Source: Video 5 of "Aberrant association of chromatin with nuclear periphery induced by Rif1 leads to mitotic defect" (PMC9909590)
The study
The authors ask how Rif1, a chromatin-binding protein that regulates replication timing, affects chromatin location in the nucleus and cell cycle progression in Schizosaccharomyces pombe, mostly by overexpressing it.

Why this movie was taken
It is part of the basic description of Rif1 at its normal level, without overexpression. Living cells express Rif1-mKO2 (red; mKO2 inserted within Rif1) and Taz1-EGFP (green; Taz1 is a telomere protein), both from their endogenous loci. The listed strain also carries nda3-KM311, a cold-sensitive mutation. Single merged panel: an enlarged view of Video 3, focused on one cell; cell and nuclear outlines are not labelled. Spinning-disk images, 41 planes 0.2 µm apart, deconvolved; Video 3 is a maximum-intensity projection. Images were taken every 2 min for 2 h; the printed clock advances only about 1 s per frame, so it probably does not show real time. The scale bar appears to read 1 µm; thin grey lines are a display grid.

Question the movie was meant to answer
Where is the Rif1 signal relative to the Taz1 signal, and how do both behave over time?

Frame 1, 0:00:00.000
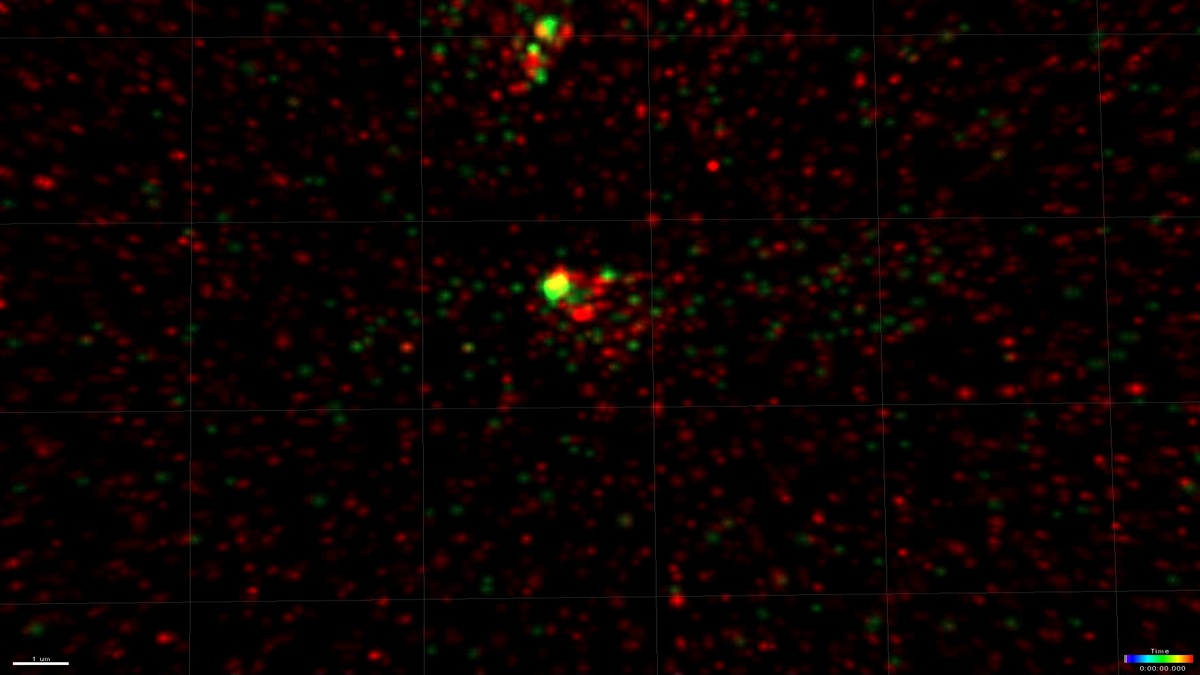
In this fission yeast nucleus, most of the visible telomeres are probably gathered into one cluster carrying both Taz1 and Rif1. Three chromosomes give six telomeres before replication, and other work shows that in interphase they group into a few foci anchored at the nuclear envelope. Taz1 binds the double-stranded telomeric repeats directly and recruits Rif1. Rif1 also binds sites along chromosome arms, where it brings in PP1 phosphatase to oppose the kinase DDK and hold back late origins. With both proteins at endogenous levels, the movie asks how much Rif1 stays with telomeres and how much lies elsewhere.

The central cell has one dominant Taz1 focus overlapped by Rif1 on one side, and a weaker Taz1 focus about 1 µm away, perhaps a separate telomere or small group. Rif1 also forms patches with little Taz1 within about 1 µm of the main cluster, plausibly Rif1 on chromosome arms. The main focus lies at one edge of this Rif1 group, as peripheral anchoring would predict, though the envelope is unmarked. Overlap in projection cannot prove contact, and similar faint dots far from the nucleus are mostly background. A neighbouring cell also has paired signals. The compact arrangement suits interphase, but one frame cannot establish the stage or whether nda3 is inactivated.

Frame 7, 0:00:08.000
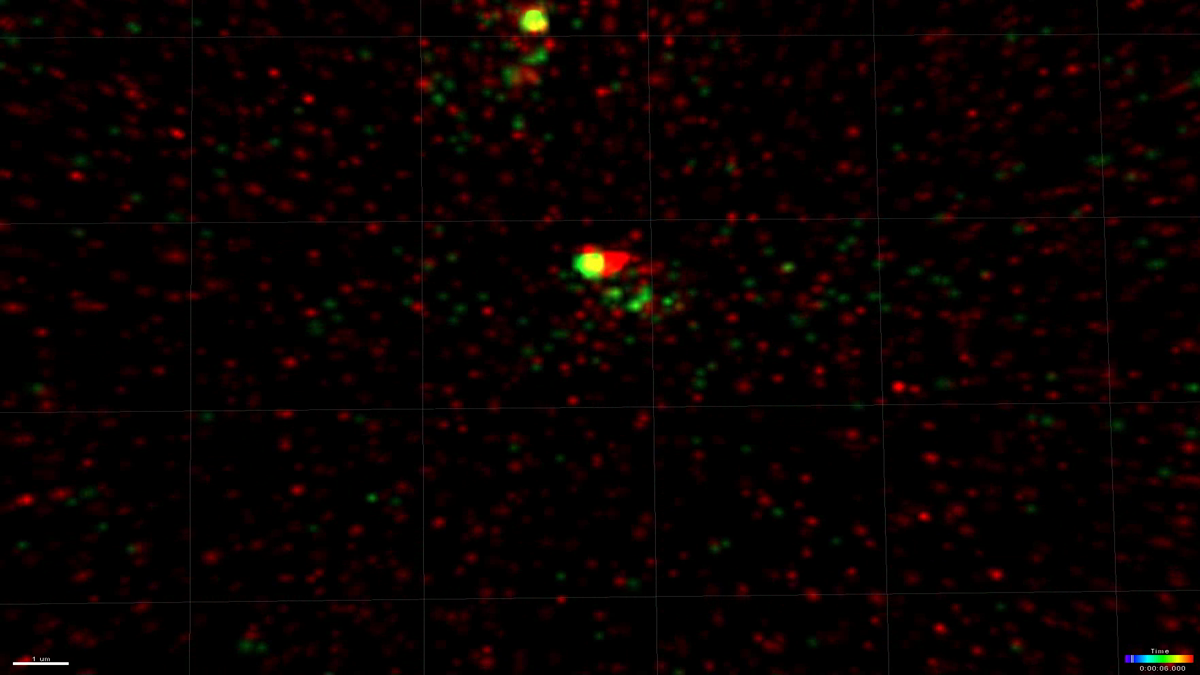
The main telomere cluster stays together and keeps Rif1 through this interval, about 12 min if frames are 2 min apart, while Rif1 just beside it reorganises. The dominant Taz1 focus never splits and always overlaps Rif1, so this association is stable. The cluster moves by up to about 0.75 µm between frames and about 1.3 µm overall, and the neighbouring cell's does not follow step for step, pointing to nuclear or telomere movement rather than stage drift alone. The weaker Taz1 foci keep changing in number and position, probably minor telomere groups moving in and out of resolvable separation.

Late in the interval, Rif1 builds up on the cluster's inward side, ending as a bright body that extends past the Taz1 focus while scattered Rif1 nearby dims. Rif1-bound chromatin may have moved against the cluster, possibly subtelomeric or arm regions, or Rif1 may have redistributed there. Projection or movement between channel exposures could add to the offset. The weaker Taz1 foci now carry little Rif1. Nothing yet shows mitosis.

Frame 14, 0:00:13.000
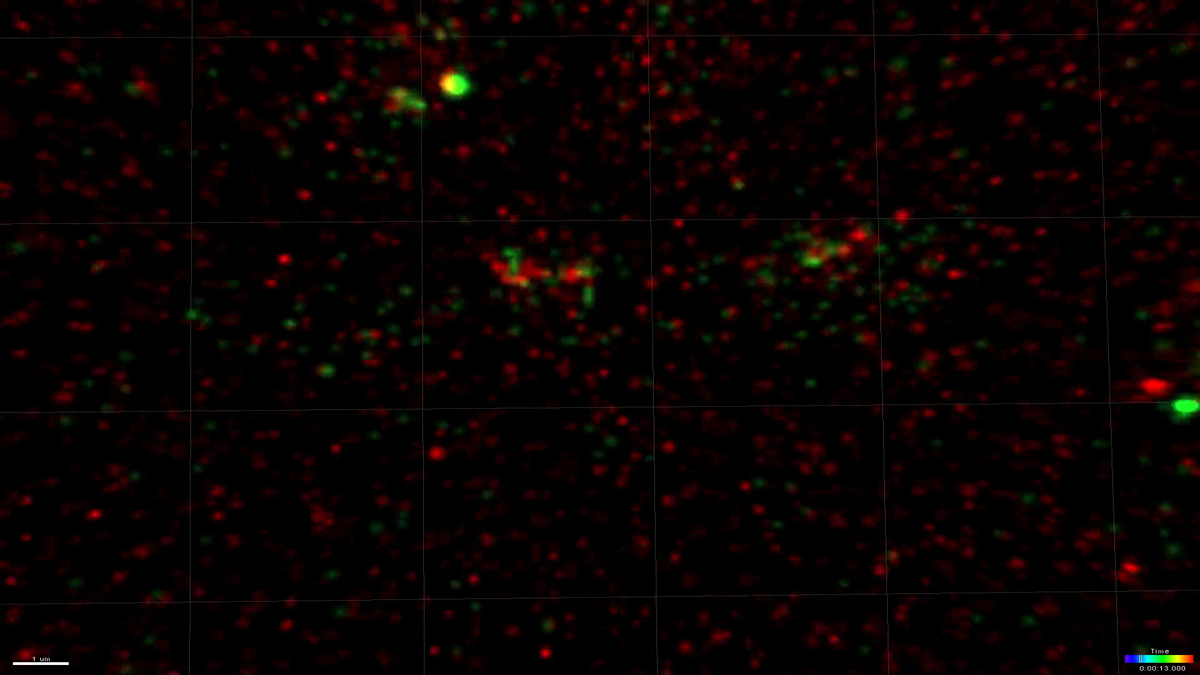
The central cell appears to have entered mitosis: its telomere cluster breaks up, then telomeres and Rif1 separate into two sets. The dense Rif1 body beside the cluster did not last, leaving Rif1 nearer a weaker Taz1 focus. The main focus then shrinks as many small Taz1 and Rif1 foci spread over 1-2 µm, some overlapping, others only adjacent. In other work, Taz1 foci rise from one to up to six between prophase and metaphase, then sister telomeres part in anaphase, with help from Aurora B (PMC10662949). Added over the whole nucleus, Taz1 and Rif1 change little as the foci scatter, and the two sets together carry about as much as the mother did just before, so dispersal rather than bulk release dims the peak. Bleaching is a smaller factor: Rif1 at telomeres across the wider field has fallen by about a quarter since the start, while Taz1 has barely changed.

Two groups then move apart, reaching about 5 µm within the last two frames, as expected for anaphase spindle elongation. The spindle is unlabelled, but this separation suggests nda3 tubulin is working. Both groups carry Taz1 and Rif1, so Rif1 is probably inherited by both daughters, without the compact telomere focus of interphase. The neighbour's shift suggests some cell or stage movement, but that cannot explain the splitting.

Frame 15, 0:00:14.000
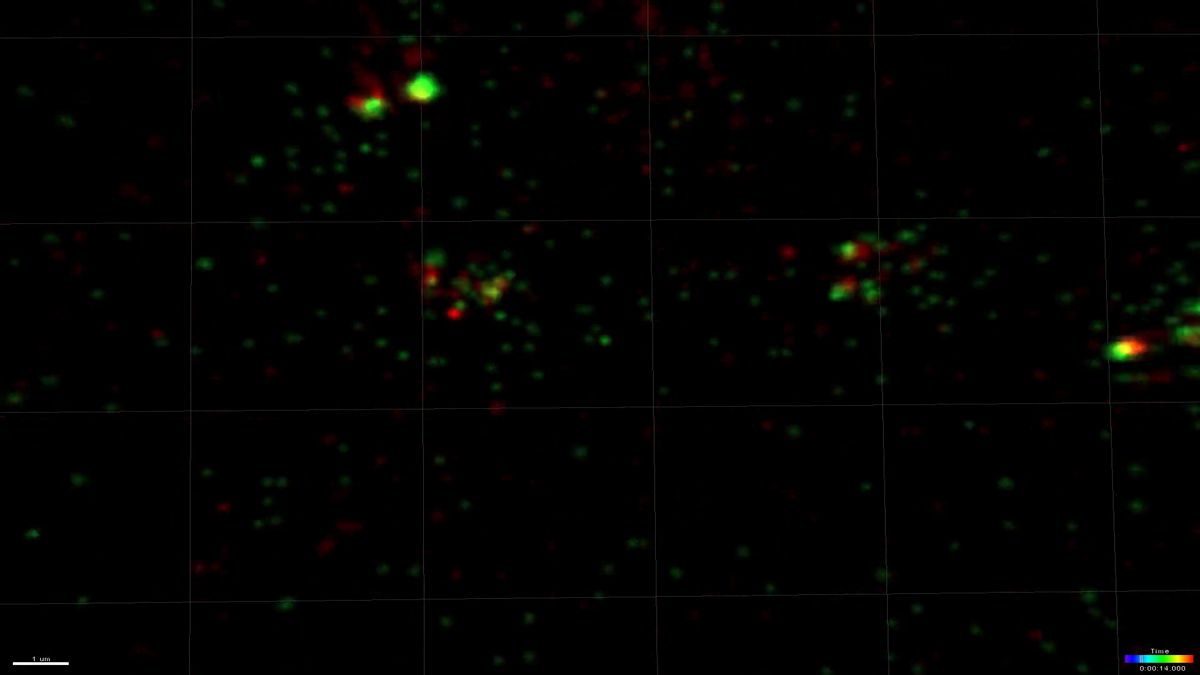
The cell continues what looks like anaphase B: the two telomere sets move from about 5 to 7 µm apart. If frames are 2 min apart, that is nearly 1 µm/min, close to known fission yeast spindle elongation rates and further support for working nda3 tubulin. The neighbour's bright cluster also shifts, so drift may explain why one set appears to travel farther, but not why the gap widens.

Telomeres in one set have sharpened into two or three Taz1 foci touching Rif1. The other set remains a looser group, with mixed foci, a Rif1-rich spot and Taz1 with little Rif1. Regrouping may be starting, though neither daughter set has a single dominant cluster. Rif1 travelling with both sets strengthens the case for inheritance on chromatin. No continuous Taz1 or Rif1 strand spans the gap, so there is no sign of lagging telomeres. Background grain changed sharply, so brightness cannot show Rif1 loading or loss.

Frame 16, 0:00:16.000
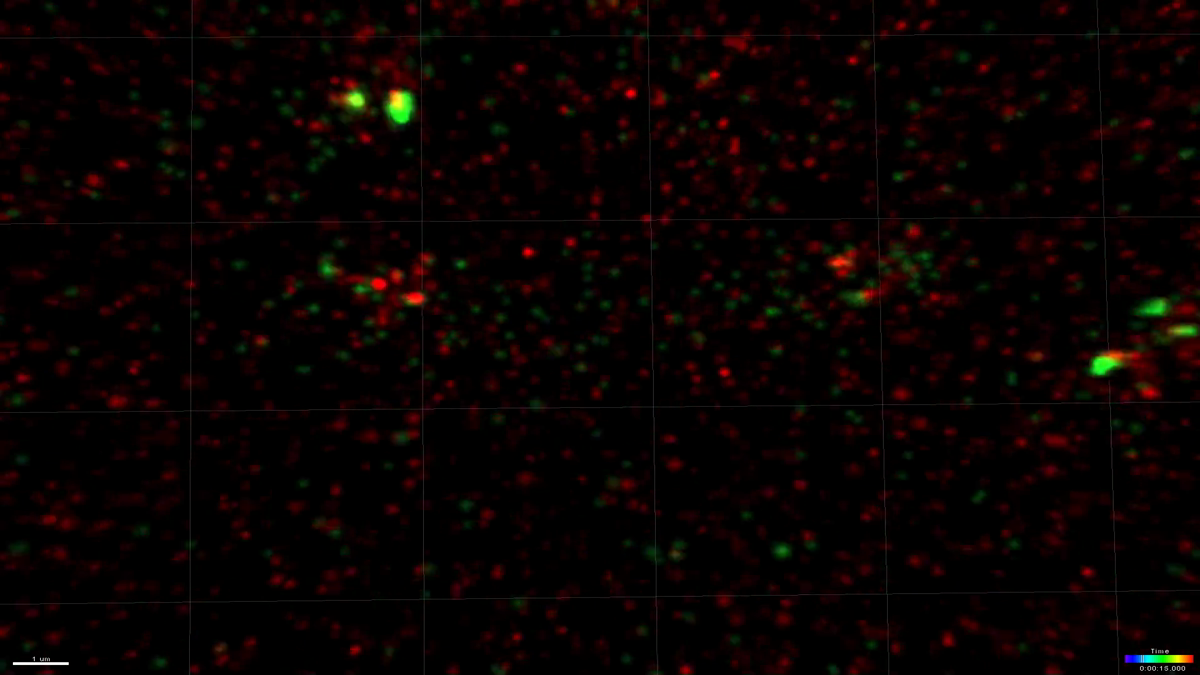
The cell is still elongating in what looks like anaphase B, carrying its two telomere sets from about 7 to 8.5 µm apart. Bright clusters in two neighbouring nuclei shift together by about 0.5 µm, revealing drift. Once that is subtracted, both daughter sets move outward, though one still travels farther. This fits a spindle pushing the two nuclei apart, with working nda3 tubulin.

The telomeres have not regrouped, so the regrouping I suggested earlier is not borne out. The farther-moving set is stretched along the division axis, with a Taz1 focus at its outer edge and two Rif1-rich spots trailing it. The other set keeps Rif1 next to weak, scattered Taz1. Both proteins thus stay with both sets, but overlap less consistently than in the neighbours' bright Taz1 clusters. Looser packing probably contributes. Since Rif1-channel speckle has risen across the whole field, the apparent Rif1 gain and Taz1 loss cannot be read as loading or release.

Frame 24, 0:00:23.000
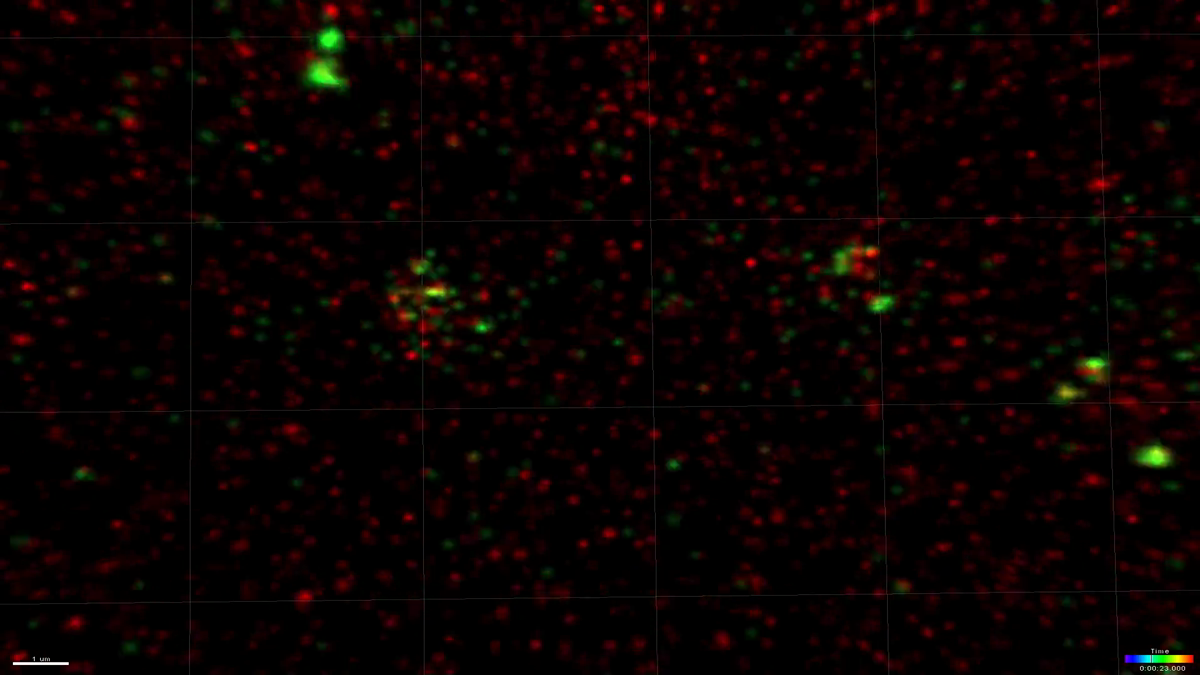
The daughter nuclei seem to have finished anaphase B. Their telomere sets stay about 8.5 µm apart briefly, draw in to 7.5-8 µm early in the interval, then hold for roughly 10 min if frames are 2 min apart. Neighbouring clusters move in other directions, so shared drift does not explain the inward step. In other fission yeast work, the spindle breaks down at maximum length and daughter nuclei then shift back toward the cell middle; that probably happened here, with the spindle unseen.

Telomere packing is now recovering, slowly and unequally. One daughter resolves into two Taz1 foci, one beside Rif1 and the other Taz1-rich; its sister stays a looser group, but brighter Taz1 foci overlap Rif1 again in the last frames. Regrouping, Rif1 rebinding or both could restore this overlap. Fission yeast G1 is short, so Rif1 may be taking up origin-timing sites now, but no S-phase marker shows it. Neither daughter matches the original compact cluster.

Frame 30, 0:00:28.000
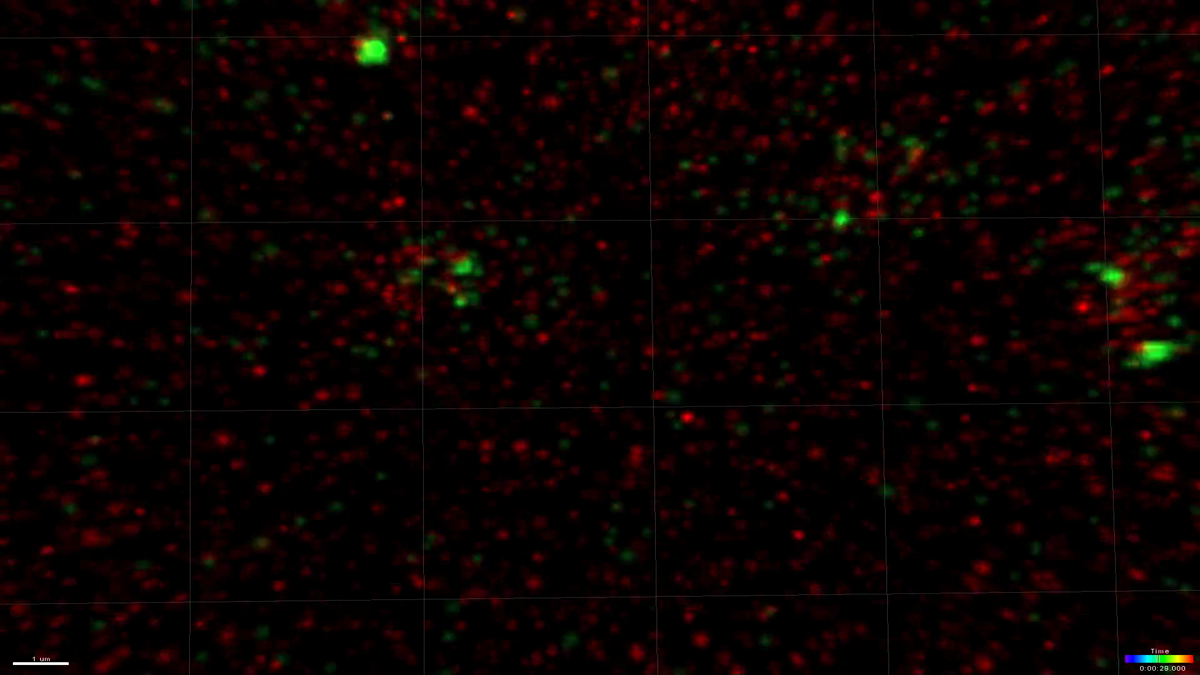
The two daughter nuclei stay about 7 to 8 µm apart, so the spindle-driven phase appears over. Telomere regrouping continues, but unevenly and reversibly. The daughter I had called looser gains a bright Taz1 focus that overlaps Rif1 for several frames, then resolves into two or three foci with Rif1 between them. Its sister goes the other way, its clear foci giving way to weak, shifting Taz1 spots. The lead in packing has thus swapped, and neither daughter has re-formed a lasting cluster, perhaps because envelope anchoring is still being rebuilt.

Late on, this sister moves about 2 µm and the nearby neighbour nearly 3 µm the same way, while the other daughter moves about 1 µm. This suggests cells pivoting or pushing one another, possibly as the daughters septate, though no wall is visible.

In other work, fission yeast S phase begins in binucleate cells before septation (PMC6945033), so replication may be under way. But Rif1 at telomeres has faded by about a third across the wider field while Taz1 has not, most likely by bleaching, so weaker Rif1 here cannot be read as origin release.

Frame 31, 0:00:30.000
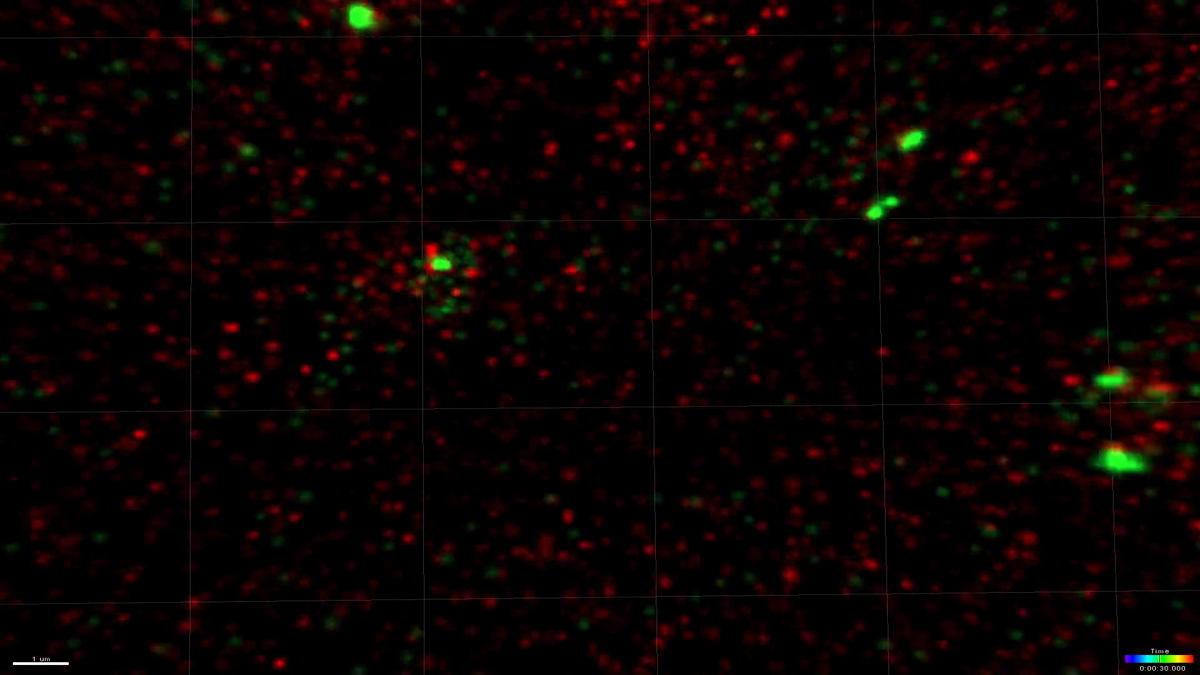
Telomeres in both daughter nuclei are packing more tightly, as expected when anchoring at the nuclear envelope is re-established after mitosis. The daughter whose Taz1 foci had become weak now has two strong groups about 1.6 µm apart, one resolving into two close foci, perhaps separate telomeres. Its sister goes from two or three foci to one dominant Taz1 focus with Rif1 against one side and fainter Taz1 around it, the closest it has come to the original interphase layout. Since the earlier gains reversed, these clusters still need to persist.

Rif1 does not concentrate to the same degree: the newly bright groups carry only a trace at one edge. Grouping and Rif1 enrichment may not rise together, but Rif1 at telomeres is down by about 40% across the wider field, most likely from bleaching, so this single frame is weak evidence.

The daughters stay about 8-8.5 µm apart. The neighbour swings back by about 2.4 µm, undoing much of its earlier move, while the nearer daughter does not return with it. This weakens my suggestion that the two were pushing each other.

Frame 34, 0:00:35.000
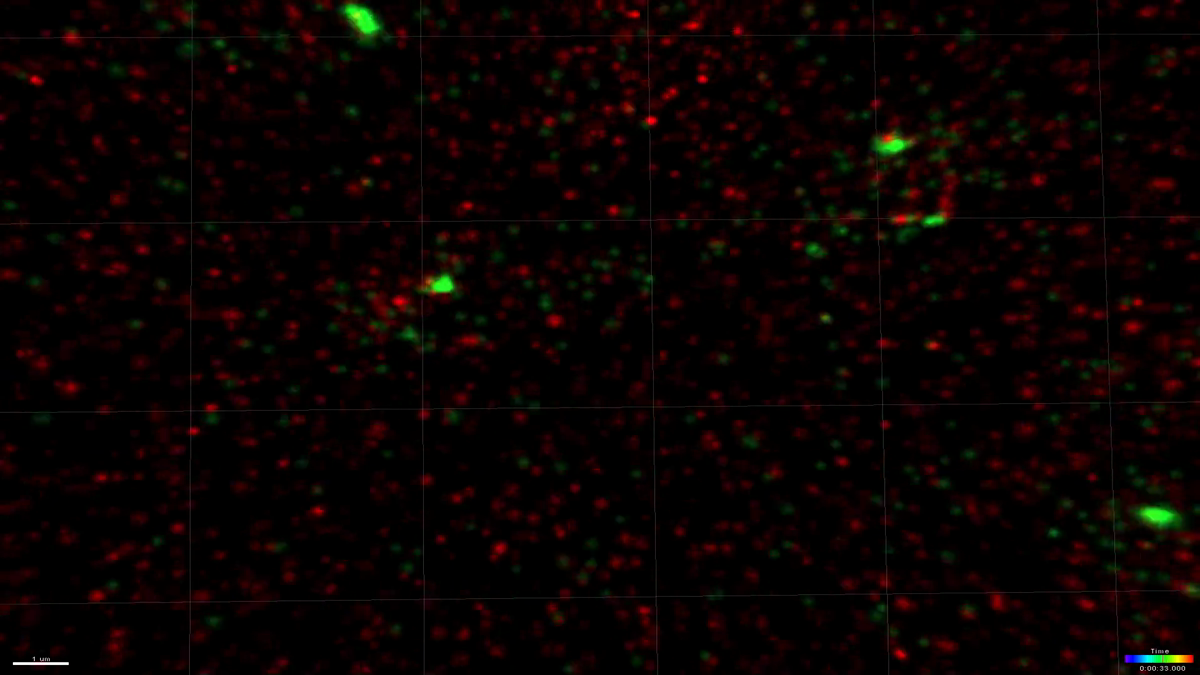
Telomere grouping now persists in both daughter nuclei, as expected if attachment to the nuclear envelope is being restored in early interphase. One daughter keeps a dominant Taz1 focus throughout, with a weaker one about 1.3-1.5 µm away, a looser version of the mother nucleus before mitosis. Its sister keeps two groups about 1.3-1.8 µm apart. One stays compact, while the other's close pair fades and then gives way to a short streak, so local packing is still changing.

Rif1 rejoins these groups: it overlaps the main Taz1 focus in both daughters midway, then lies at its edge, and it also flanks the sister's streak. The weak Rif1 I noted last time was therefore temporary and gives little support for separating Rif1 enrichment from grouping. Rif1 patches away from Taz1 may again be on chromosome arms, though speckle makes this uncertain.

The daughters remain about 8.5 µm apart. In the nearby neighbour, two Taz1 clusters become one, through fusion, overlap in projection or loss from view.

